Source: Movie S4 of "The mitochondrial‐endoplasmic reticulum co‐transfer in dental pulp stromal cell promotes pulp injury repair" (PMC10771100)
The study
The authors culture dental pulp stromal cells (DPSCs), injure some with bacterial lipopolysaccharide (LPS), and ask whether healthy cells pass mitochondria to injured ones and whether contacts between mitochondria and the endoplasmic reticulum (ER) matter. They lower or raise Mfn2, a protein linking the two organelles.

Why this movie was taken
It shows mitochondria in DPSCs with no Mfn2 change named in the caption, as the likely comparison for films of cells with Mfn2 silenced or overexpressed. Red is mito-mRFP, marking mitochondria; no other colour is visible in the frames supplied. Single panel, live confocal imaging. The methods give a 15 s interval for live imaging; the file has about 14 distinct frames. No clock or scale bar is visible. The caption does not say whether the cells are human or rat.

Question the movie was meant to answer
How are mitochondria distributed in these cells, and how much, if at all, do they move over time?

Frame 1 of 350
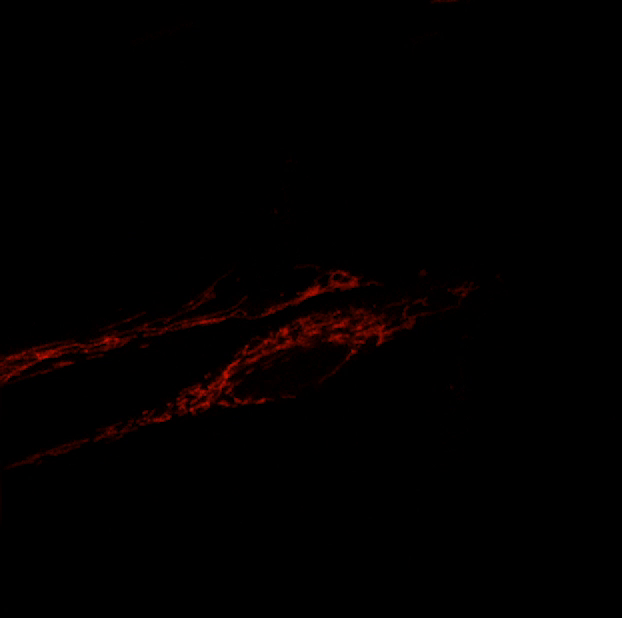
Dental pulp stromal cells are spindle-shaped, and their mitochondria form a changing network of tubules that fuse, divide and travel. In other mammalian cells, kinesin and dynein haul mitochondria along microtubules through Miro and TRAK adaptors, while ER contacts help mark division sites and pass calcium and lipids. Mfn2 sits in the outer mitochondrial membrane, where it promotes fusion, helps link mitochondria to the ER and binds Miro, so altering it could change shape, contacts and movement together. This film probably gives the baseline with Mfn2 unaltered.

Here mito-mRFP shows what appear to be two neighbouring elongated cells. One packs its mitochondria around an unlabelled oval, almost certainly the nucleus, with most along one flank and only thin strands along the other. From there shorter rods and tubules extend into a tapering process. The neighbour holds long, nearly parallel tubules, as expected if they follow microtubules, with a small loop near one end and finer side branches. The networks are largely tubular rather than broken into dots, which argues against severe fragmentation.

ER and plasma membrane are unlabelled, so neither organelle contacts nor a bridge between the cells can be judged, and movement needs later frames.

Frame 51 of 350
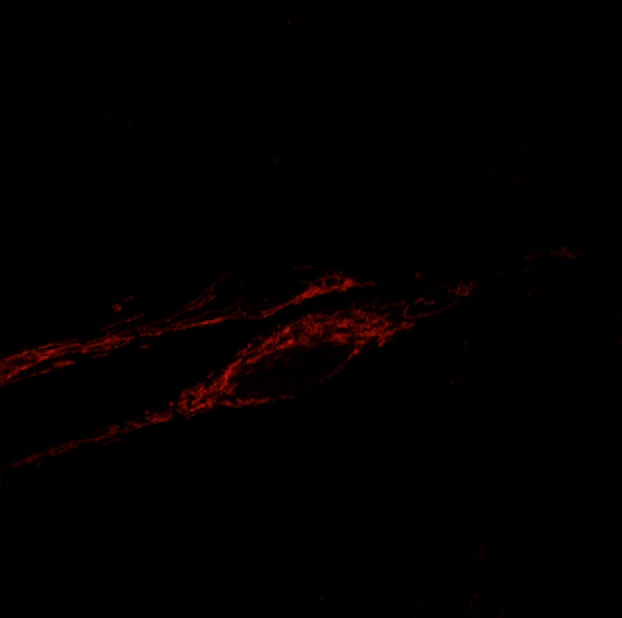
The neighbour's end is already drawing back, while most other mitochondria in both cells only bend and shift locally. If each distinct image is one 15 s step, this covers about 30 s. In that time the thin tail beyond the neighbour's loop withdraws along the cell axis by roughly a fifteenth of the nucleus's length, and the loop and a small isolated spot beyond it slip the same way. The perinuclear mass edges slightly in the opposite direction, so a shift of the whole field cannot explain both. Cell-end retraction carrying its mitochondria is the likeliest reading, though the membrane is unlabelled.

The thin, sparse parts also change shape most. The neighbour's loop flattens from a ring to a narrow slit, and the tiny loop at its thin neck, clear at first, opens into an angular kink. In the perinuclear cell, the corner of the fine tubule running from near the nucleus to a distal cluster rounds into a hook, with the tubule still continuous. Motor pulling or cytoskeletal jostling could explain this, and fusion or fission cannot be told from tubules crossing or leaving focus.

Mitochondria also appear above the neighbour and beyond the far tip, but abruptly and without a visible path, so they more likely entered the optical plane than travelled there.

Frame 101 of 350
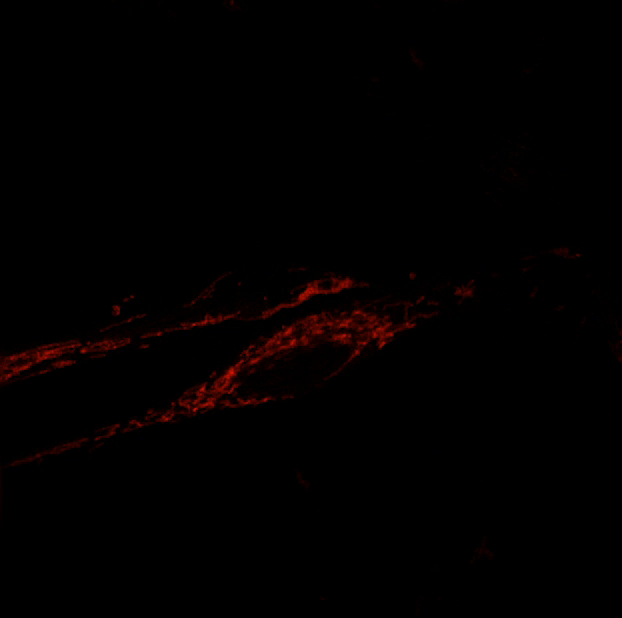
A fine mitochondrial tubule breaks beyond the nucleus, the clearest change in how tubules link up. The hooked tubule that reached the distal cluster is continuous at the start; one step later a gap has opened in its outer part, leaving a stub near the nucleus and a short tail on the cluster. By the end the tail has mostly shrunk into the now compact, isolated cluster. Both broken ends stay visible on either side of the gap, so fission or tearing followed by recoil fits better than the whole tubule tilting out of the optical plane, although no division protein is labelled.

The neighbour loses its parallel strand along its middle stretch within one step, with a diffuse haze left in its place, so it probably drifted out of focus. Gaps break the remaining track, but the pieces stay in line, probably along the same microtubules. Its loop opens again, so the earlier flattening was reversible bending rather than collapse.

The neighbour's tail keeps withdrawing, by about an eighth of the nucleus's length since the start, and the isolated spot beyond it follows. The perinuclear mass creeps slightly the other way, toward the distal cluster, while tubules close the gap between it and the process. No mitochondrion can be followed on a fast run, although 15 s sampling could miss brief motor-driven runs.

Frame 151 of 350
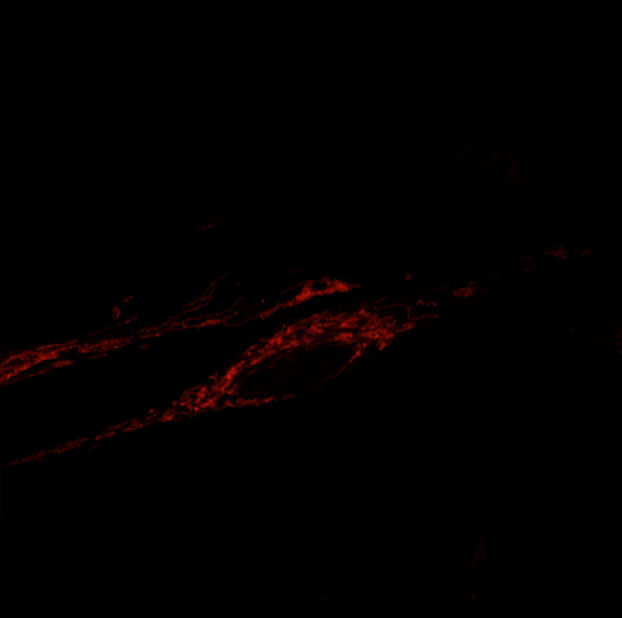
The neighbour now shows more of its tubular network along the middle stretch, where fine strands run beside the main track and its side branch resolves into two threads. They are faint midway through the interval and clearer by its end, roughly where a parallel strand faded earlier. That earlier loss was therefore probably a tubule leaving the optical plane, not fission or breakdown. Fresh branching or sliding along neighbouring microtubules could also contribute, but no tip can be followed growing out.

Beyond the nucleus, the isolated cluster loses the last of its broken tail and changes from a compact star to an elongated patch, while the stub of the severed tubule keeps its free end. Two nearby short rods line up into one wavy tubule, which then thins at its middle. Fusion could do that, but so could brief contact.

The two cells' mitochondria continue to slide in opposite directions. The neighbour's tail and the spot beyond it draw back further, the tail by about a fifth of the nucleus's length since the start, while the perinuclear mass has crept a few hundredths of that length toward the distal cluster, which barely moves. After roughly 90 s, if the 15 s step holds, local reshaping is thus added to a slow, collective drift that looks more like cell movement than motor-driven runs.

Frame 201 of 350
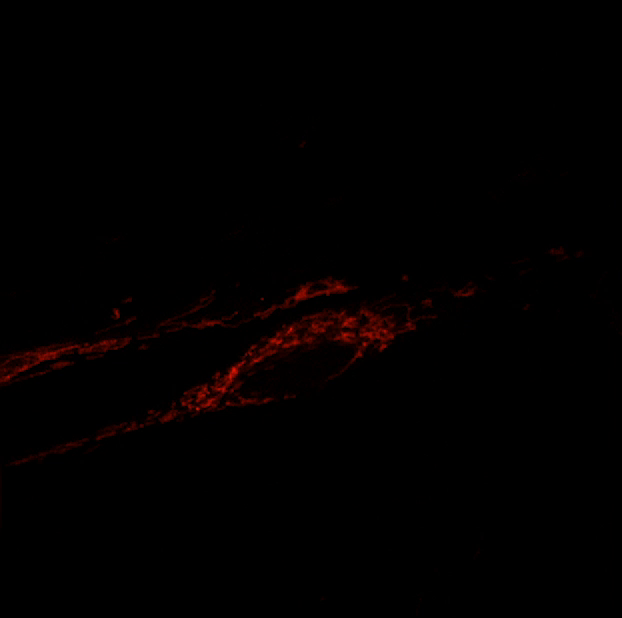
The mitochondria keep reshaping, and the neighbour's network thins again along its middle stretch. The fine strand beside the main track fades, and the side branch first narrows, then ends nearer its base. Having appeared only recently, these strands fit thin tubules drifting through the optical plane better than repeated growth and loss, although the branch tip could have retracted along its microtubule. The neighbour's loop narrows, then reopens into a long ring, further evidence of reversible bending.

Beyond the perinuclear cell's nucleus, the wavy short tubule is reduced to a compact spot within one sampled step: its outer half is gone and the inner half has rounded up. The outer half may have been drawn in, split off or left the optical plane; with one organelle affected, this says little about fragmentation. The nearby cluster becomes a bent rod. Small gaps open within the perinuclear mass.

The withdrawal of the neighbour's tail continues but adds little here, while the perinuclear mass still slides slowly the other way. After about 120 s, if the 15 s step holds, the tail has withdrawn by a little over a fifth of the nucleus's length since the start. Mitochondria are therefore being carried with the cell end, but none makes a clear run of its own.

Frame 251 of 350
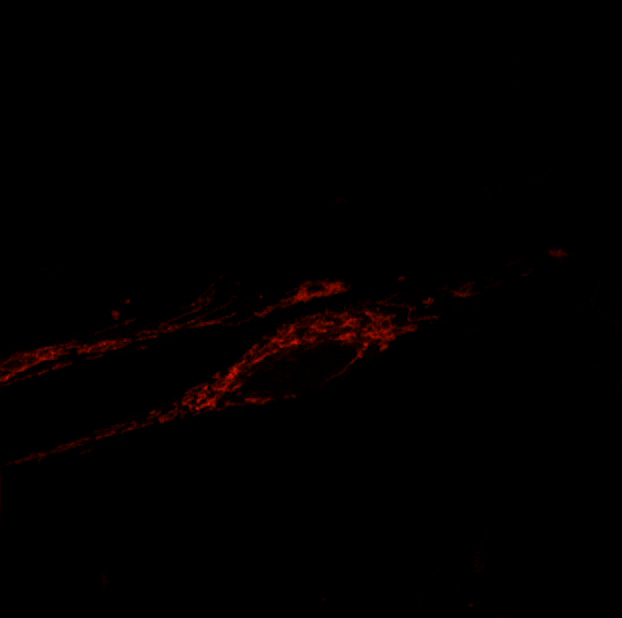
The neighbour's middle stretch again shows its full set of side tubules. Faint threads return first, then sharpen into a narrow fan leaving the main track, with the side branch reaching past its last end point and a finer strand between it and the track. Strands have now faded and returned along much the same paths, which weakens the retraction I allowed for earlier in the side branch: these are probably lasting tubules, perhaps along splayed microtubules, that drift through the optical plane.

The neighbour's end itself does retract. The thin pointed tail beyond its loop is drawn in until the end looks blunt, and the isolated spot beyond follows, so the tail now lies more than a quarter of the nucleus's length behind its starting point. Tail and spot moving together suggest a shortening cell process rather than separate transport of each mitochondrion.

In the perinuclear cell, the strand along the nucleus's sparse flank shortens into a thicker segment with a weaker link to the main mass; bunching, fission or tilting could each do this. Its inner end has moved toward the distal cluster along with the perinuclear mass. Beyond the nucleus, the compact spot and bent rod hold their places. After about 150 s, if the 15 s step holds, the layout is recognisable, but the two cells' mitochondria have slid past each other.

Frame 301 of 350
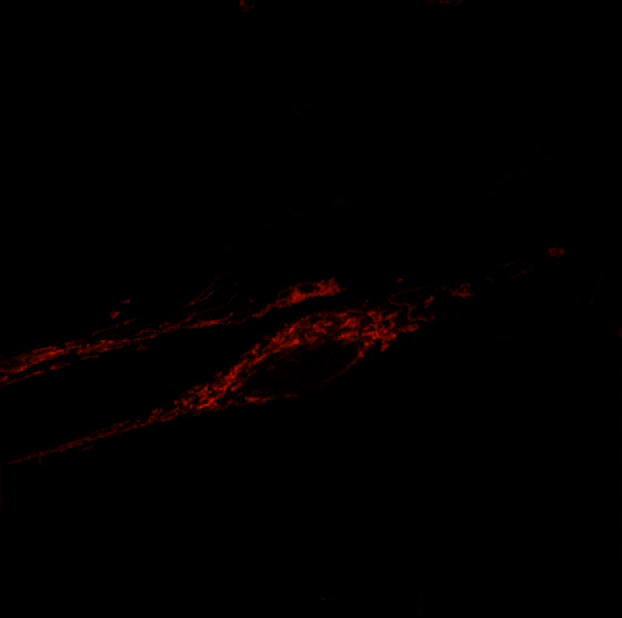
Both cells continue to reshape their mitochondria, most clearly beyond the perinuclear cell's nucleus. There a stepped tubule curls into an open hook while its base stays at the edge of the mass, as expected of a flexible tubule anchored at one end and pushed or pulled by motors or the cytoskeleton. The nearby compact spot lengthens into a short rod again, so its earlier rounding was probably reversible curling or tilting, not lasting fragmentation. The stub of the severed tubule has not rejoined the cluster.

Along the nucleus's sparse flank, the thick segment regains a thin link to the piece beyond it, and rods in the process line up into a more continuous strand. Fusion could do this, but so could alignment within the optical plane.

The neighbour's side branch first joins the main track by a bend, then fades at its base, leaving its outer part in place, which argues against tip retraction of the branch. Its blunt end still draws back, while the perinuclear mass still creeps the other way. After about 180 s, if the 15 s step holds, the neighbour's end has withdrawn by nearly a third of the nucleus's length, slow collective movement without any fast individual run.

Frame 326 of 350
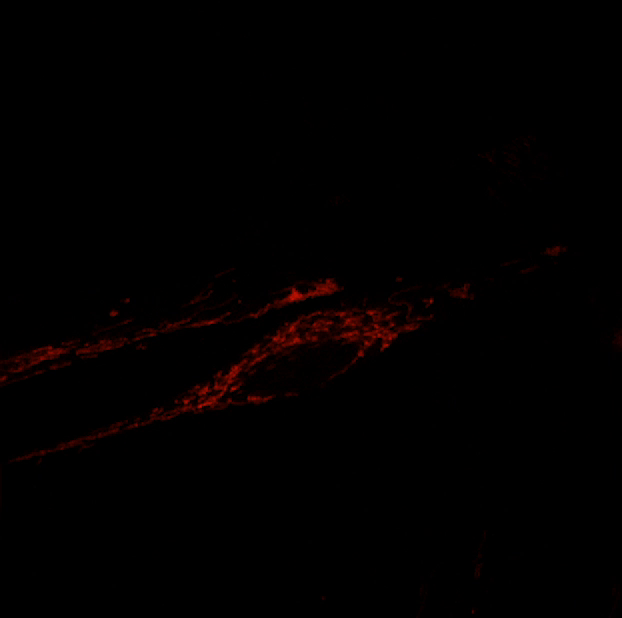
Tubules change shape again over what is probably a single 15 s step, too short for the slow sliding of the two cells to add much. In the neighbour, mito-mRFP signal concentrates into a knot where the loop meets the track, about a third brighter at its peak than one step before, and the loop's upper arm dims. Mitochondria may be bunching or overlapping there, as a shortening cell end would encourage, or the arm may be tilting out of the optical plane; more matrix content is unlikely so quickly. The outer piece of its side branch stays on the old path, still cut off from its base, again suggesting a lasting tubule seen in parts.

Along the nucleus's sparse flank, the thin link loses continuity again, which weakens the fusion I allowed for earlier, though brief contact and separation remain possible. The hooked tubule stays anchored beyond the nucleus. Faint mitochondria elsewhere appear without a path, consistent with a focus shift.

After about 195 s, if the 15 s step holds, this presumed baseline shows local flexing on a recognisable layout that has itself shifted: the neighbour's end has withdrawn by about a third of the nucleus's length, and the perinuclear mass has moved several hundredths of that length the opposite way.

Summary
Dental pulp stromal cells keep mitochondria as flexible tubules, which in other mammalian cells are held and moved by microtubules, motors and ER contacts. Here mito-mRFP shows two elongated cells, one with a dense mass beside its nucleus and one with long parallel tubules. Times assume 15 s per distinct image, about 195 s in all. Between 30 and 45 s a fine tubule linking the nuclear region to a distal cluster broke, leaving a stub and an isolated cluster that did not rejoin. From 45 to 180 s the neighbour's side tubules faded and returned along similar paths, probably by drifting through focus. Beyond the nucleus, a short tubule rounded up by 120 s and lengthened again by 180 s, when another curled into a hook. At 195 s the neighbour's loop had a bright knot.

Throughout, the two cells' mitochondria slid slowly in opposite directions. The tip of the neighbour's tail withdrew by about a third of the nucleus's length, its loop by about a fifth to a quarter. The perinuclear mass, with the unlabelled nuclear oval, advanced the other way by roughly 5 to 9 hundredths of that length, while the distal cluster barely moved.

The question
The movie answers this partly. Mitochondria are mainly tubular, crowded along one flank of the nucleus and extended along the cell axis (frame 1), and this layout remains recognisable to frame 326. Two kinds of movement are visible: local bending and reshaping (frames 51, 201, 301), and slow, directional, collective displacement (frames 1, 101, 201, 251, 326), which is probably cell movement carrying mitochondria rather than motor transport. A uniform drift of the field cannot explain opposite directions. I could not follow any mitochondrion on a fast run, but sampling every 15 s in one optical plane would miss fast or out-of-focus runs. Fission is likely for the severed tubule; other fusion and fission events are uncertain. ER contacts and transfer cannot be judged, nor can this film alone show any Mfn2 effect.

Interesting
First, a small isolated mito-mRFP spot beyond the neighbour's loop moves back with it, by about a fifth of the nucleus's length, and slows late in the film. Both may sit in a retracting cell end. I am confident of the shift, moderately of the cause. A membrane dye and tracking would separate retraction from transport along microtubules.

Second, compact round bodies beside the neighbour's track appear abruptly by frame 26 and persist to frame 326. They could be mitochondria in a thin process, in another cell or outside cells, which matters for transfer. I am unsure; membrane labelling, z-stacks and a membrane-potential dye would help.

Third, mitochondria favour one flank of the nucleus throughout and move forward with it. The centrosome and its microtubules may lie there, or the nucleus may leave little room in this plane on the other side. The asymmetry is clear, its cause a guess. Centrosome, tubulin and ER labels with z-stacks, then nocodazole, would test it.

